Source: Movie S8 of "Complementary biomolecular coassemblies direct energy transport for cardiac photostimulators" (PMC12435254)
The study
The authors make peptides carrying light-absorbing electron-donor (quaterthiophene) and electron-acceptor (perylene diimide) units, mix them in water, attach them to surfaces, and test them as an interface for neonatal rat ventricular myocytes (NRVMs) and human stem cell-derived cardiomyocytes, with no genetic modification of the cells.

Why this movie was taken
It belongs to tests on muscular thin-film constructs made by digital light processing (DLP) 3D printing. NRVMs are seeded on a DLP-printed cantilever that bears an interfacial layer of the photocrosslinked peptides. The movie is captioned as taken after 2 min of 415 nm light pulsed at 2 Hz; whether the light is on throughout is not stated. It is a single camera view with no fluorescent marker described. The purple tint may come from the light, but this is not stated. No clock is printed and the frame interval is not given; 100 frames, about 65 distinct. Scale bar 0.5 mm.

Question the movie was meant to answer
Does the cell-bearing printed construct move after this period of pulsed light, and if so, how and how often?

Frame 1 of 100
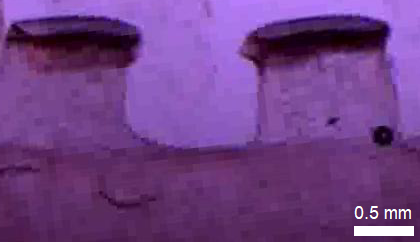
Neonatal rat ventricular myocytes form a thin muscle layer on soft printed cantilevers, and their shortening should bend each film. Two such cantilevers, each about 1.1 mm wide, project from a shared base, so only their far ends are free to move. Individual myocytes cannot be resolved at this scale, so film movement has to serve as the readout of the whole tissue's contraction.

In cardiac myocytes generally, depolarisation opens L-type calcium channels, calcium release from the sarcoplasmic reticulum follows, and the sarcomeres shorten; gap junctions spread the excitation so that a sheet can pull together. The peptide layer beneath the cells absorbs light, and charge separation between its quaterthiophene and perylene diimide units could depolarise the adjacent membranes, though local heating or photochemistry could also contribute. Neonatal myocytes also beat spontaneously, so movement alone would not prove that light is pacing them.

Both free ends show a broad dark edge and foreshortened face, suggesting that the films already curl out of plane. That curl probably combines resting cell tension with stress in the printed film. One frame cannot say whether the muscle is contracted or relaxed; repeated displacement of the tips relative to the base would reveal beating.

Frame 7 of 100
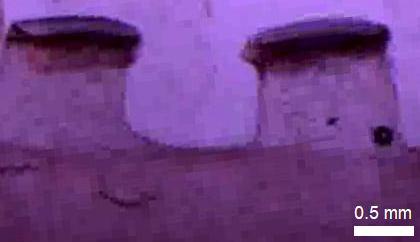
The muscle on one cantilever, the one with the dark round spot at its root, appears to begin a twitch. Its film holds still through frame 6, then in a single frame step its curled free end shifts a few hundredths of a millimetre toward the base. The base and the marks near the film's root stay in place, so the film itself is bending rather than the camera moving; compression smears the tip's edge, so the distance is approximate.

The sudden start after rest fits many coupled myocytes shortening nearly together as calcium is released, adding to the existing curl; slow drift or swelling of the film would not look like this. The resting posture in frame 1 was therefore probably the relaxed state.

The neighbouring cantilever does not move. Its cells may be electrically separate, sparser or too weak to bend the film. One movement cannot distinguish light pacing from a spontaneous beat; recoil and a repeat are still needed.

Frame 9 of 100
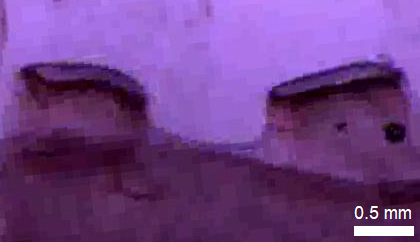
The muscle has gone from the first hint of a twitch to a powerful contraction that bends both cantilevers. Most of the stroke comes in one frame step: both outer edges sweep about 0.35 mm toward the base by frame 8, then the motion slows by frame 9. On the cantilever with the round spot, the tip-to-spot distance falls by nearly half, from 0.96 to about 0.5 mm, so sideways drift of the construct cannot explain it, though tilting may exaggerate the shortening.

The neighbouring film now bends too, so my suggestion that its cells were separate, sparse or weak looks wrong. Its start up to one frame later could reflect excitation spreading through cells on the base, or a common trigger reaching both.

The base shifts about 0.1 mm sideways and its edge slopes beneath the film with the spot, so it is no longer a fixed reference. Probably the films pull on it, or myocytes on it shorten as well. The dark band now crossing the base below the neighbour is probably that film curling back over it, or its shadow. Relaxation has not appeared at the neighbour, and pacing remains untested.

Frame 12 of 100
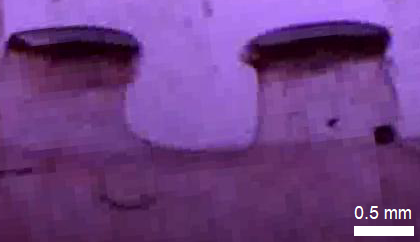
The heart muscle now relaxes, and the films spring back to nearly their resting posture. The outer edges swing outward by almost 0.4 mm, and the tip-to-spot distance regains most of what it lost, reaching about 0.91 mm against 0.96 mm before the twitch. This recovery makes it unlikely that the film detached or deformed permanently, and supports the first posture as the relaxed state.

The cantilever with the round spot starts recovering first, by frame 10. Its neighbour is still curling then, and makes most of its return in the step to frame 12. That matches the order of onset and would fit delayed activation, though different film loads or stiffness could also stagger the recoil. The base levels as the leading film uncurls, before the neighbour recovers, so its slope was reversible and tied to that film's contraction.

In cardiac myocytes generally, SERCA pumps and sodium-calcium exchange lower cytosolic calcium and cross-bridges detach; here the elastic film probably then recoils. One complete twitch gives no rhythm, so light pacing remains untested.

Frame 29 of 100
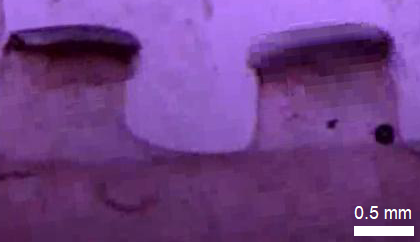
The muscle is now beating repeatedly: it completes a second twitch and seems to begin a third. The film with the round spot contracts abruptly at frame 19 while its neighbour has barely moved. By frame 21 both are bent and the base is distorted; they recoil over frames 22-23 and nearly rest from about frame 25. At frame 29 the leading film's tip shifts again, though compression smears it.

Onsets near frames 7, 18-19 and 29 suggest a fairly steady cycle of 10-11 frames, but the unknown frame interval prevents conversion to hertz or a test against the 2 Hz light.

The same film leading again makes a fixed activation route more likely, perhaps from a pacemaking site in or near it through cells on the base, though a difference in film loading remains possible. Relaxation is large but not quite complete: the films come to rest about 0.05 mm short of their posture in frame 1 and are still creeping outward late in each pause. That could be slow film recoil or a little residual tension carried from beat to beat, so calcium is probably mostly, but not demonstrably fully, cleared each time.

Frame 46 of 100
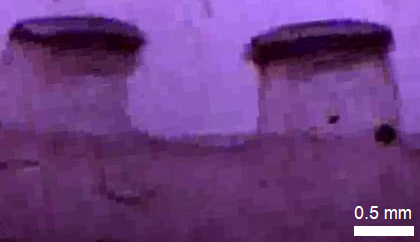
The heart muscle keeps beating at nearly the same pace, and its strokes have become larger. The third and fourth beats, peaking near frames 31 and 41, cut the leading film's tip-to-spot length by nearly 60%, to about 0.4 mm, whereas the first two left it at 0.5-0.55 mm. A dark band now also crosses the base below this film, as expected if it curls further back on itself. Stronger calcium release or recruitment of more cells could produce this; a change in the construct's tilt may add to it. Between these beats both films rest through frames 35-39. With onsets near frames 7, 18-19, 29 and 39-40, the cycle remains 10-11 frames, which fits pacing or one steady spontaneous pacemaker.

The leading film is already recoiling at frame 42, while its neighbour stays tightly curled and uncurls mostly by frame 43. This repeats the earlier order, favouring a stable activation route or fixed mechanical difference.

The neighbour's curled outline and dark lower margin hide a base mark that reappears afterwards, so the film folds over the base. The round spot barely moves at the peak, but swings about 0.07 mm sideways as the film recoils, so each release jolts the construct. Near the neighbour, base and film rest about 0.1 mm further outward than at frame 29, suggesting construct settling or tilt rather than lost muscle tone.

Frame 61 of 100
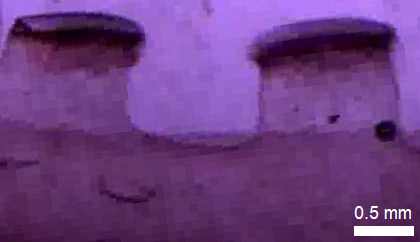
The muscle completes a fifth beat without losing rhythm or strength, then probably starts another. The film with the round spot starts to bend at frame 50, and at frame 51 its outer edge is about 0.55 mm nearer the base, with tip-to-spot length again reduced by more than half. A slight softening of its tip at frame 61 suggests the next onset, about 11 frames later, as before.

Shortening takes one or two frames, whereas the leading film's recoil is spread over frames 52-55, followed by roughly half a cycle of rest. That asymmetry fits rapid calcium release and slower calcium removal, with the film's elasticity and fluid drag also shaping the recoil.

The neighbour again starts and relaxes later, and both films regain their resting curl, so neither fatigue nor growing contracture is visible.

One beat per 2 Hz pulse would require about 22 movie frames per second, but no light flash marks the onsets or any other frame. In the authors' companion recording of a printed cantilever under pulsed 415 nm light (Movie S7), each pulse turns the view vividly violet, so the light was probably off, or kept from the camera, while these beats were filmed. If it was off, this is spontaneous beating or an after-effect of the light, not pulse-by-pulse pacing.

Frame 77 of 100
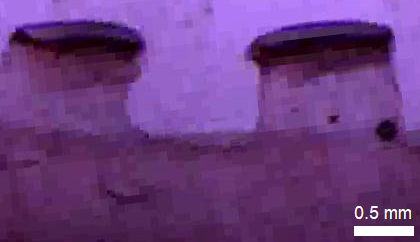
The heart muscle keeps its rhythm and force through two more strong beats. The bend suspected at frame 61 was a full contraction: both films are tightly curled at frame 62, the leader is recoiling by frame 64, and both are nearly back by frame 66. After rest through frame 71 the next beat begins, and by frame 73 the film with the round spot is fully bent while its neighbour is only a blur in mid-stroke. That onset is about 11 frames after the last. The leading film's tip-to-spot length again falls by nearly 60%, so fatigue is still not evident. The neighbour's outline folds over the base, and its dark lower margin is probably its free edge or the shadow of that edge.

The leading film still moves first, but its lead varies: at frame 62 both strokes are already complete, whereas at frame 73 the neighbour trails by almost a frame. A fixed conduction path would give a steadier delay, although one-frame sampling is too coarse to measure it well.

Relaxation has two phases. Both films regain most of their posture by frame 77, but the neighbour remains about 0.07 mm short of its frame 61 position. It was similarly short at frame 66 and crept outward by frames 69-71, so this is probably a slow tail rather than contracture. Lingering cross-bridges or viscoelastic film recoil could produce it. The steady cycle still cannot establish light pacing.

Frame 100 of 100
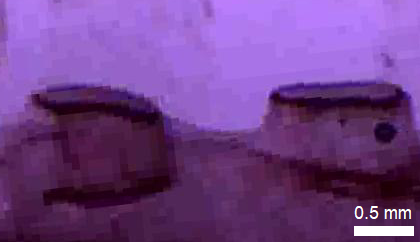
The muscle contracts twice more, as strongly as before but at longer intervals. The film with the round spot is in mid-stroke at frame 85 and fully bent at frame 86, with its neighbour following at frame 87. The leader's displacement at frame 89 is the end of its recoil, and both films are close to rest by frames 90-91. They stay still through frame 97. At frame 98 the leader is again in mid-stroke, by frame 99 it is fully bent while its neighbour is a blur, and at frame 100 both are curled.

In both beats the leader's tip-to-spot length falls by about 60%, from 0.9 to 0.35 mm, so strength and activation order persist to the end. Dark lower margins lie across the base, again fitting films curled back over it, or their shadows.

No beat is missing, but the cycle has stretched from about 11 frames to 12-13, and most of the added time is rest. The muscle's contraction is therefore unchanged while whatever triggers it comes later. A slowing pacemaker would do this; if the light is off, so would fading of an after-effect, and uneven frame timing cannot be excluded. The movie shows repeated, coordinated bending, but without visible pulses or an unlit control in the same construct it cannot establish pacing.

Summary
Neonatal rat ventricular myocytes on two soft printed cantilevers shorten together, and each shared twitch curls the films toward their common base. In cardiac myocytes generally, depolarisation triggers calcium release and sarcomere shortening; calcium removal then permits relaxation, here probably helped by elastic recoil.

The films rest through frame 6. Nine contractions follow, with onsets near frames 7, 19, 29, 40, 50, 61, 72, 85 and 98. Most of each stroke takes one or two frames, and recoil takes a few more. The film with the round spot loses 40-50% of its tip-to-spot length in the first two beats and nearly 60% in every later one, so bending grows early and is then held to the end without visible fatigue. More cells joining or stronger calcium release could explain the rise; a change in the construct's tilt may contribute.

The interval is 10-11.5 frames at first, then lengthens to about 12.5 and 13.4 in the last two cycles. No beat is missed.

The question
The movie answers this partly. Clearly, both cantilevers move: they rest at frame 1, are strongly bent at frames 9 and 100, and recover after every completed beat. The movement is a repeated inward curl in which the outer edge sweeps about 0.4-0.6 mm, not drift of the construct. There are nine contractions, one every 10-13 frames.

The rate in hertz is not fixed by this movie, because frame timing is unknown. In the companion recording of a printed cantilever under the same light (Movie S7), pulses recur every 12.4 frames, which at 2 Hz means about 25 frames per second. Only if this movie plays at the same speed would its beats come at roughly 1.9-2.5 Hz.

Nor can the movie show that light drives the beats. The pulses are vivid violet flashes in Movie S7, yet no frame here shows one, so the light was probably off or kept from the camera. The steady purple tint is not evidence of light, because the "before" half of Movie S7 has it too. In Movie S7 the film is still for all 100 frames before light and twitches four times during nine flashes, with no fixed delay. That fits light promoting beating without one beat per pulse, as reported for a related quaterthiophene peptide (PMC13614055). This movie has no unlit or peptide-free comparison, and neonatal myocytes also beat spontaneously.

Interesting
1. The pause between beats lengthens late in the movie, from about 7-8 to 10 frames measured at half-stroke, while the twitch itself stays near 3-4. A slowing pacemaker or a fading after-effect of light could cause this. I am moderately confident: near-identical frames occur only during pauses, so they may be true stillness, but uneven timing there would mimic the change. Timestamped video with a pulse marker, continued after the light stops, would test it.

2. The film with the round spot starts first in all nine beats and usually relaxes first. It leads at mid-stroke by about 0.7-1.1 frames in seven beats but by only about 0.1 in two. A pacemaking site near that film could explain the order, as could different film loads; the variable lead argues against one rigid conduction delay, but sampling is coarse. I am confident of the order, but not its cause. Optical mapping, or cutting the tissue between the films, would separate these.

3. Recoil ends in a slow outward creep, visible after several beats, and over the first two beats the films settle about 0.05 mm short of their starting posture. Lingering cross-bridges or viscoelastic film could produce it. I am moderately sure of the creep. Calcium imaging with tip tracking, compared with recoil of cell-free or blebbistatin-treated films, would distinguish them.

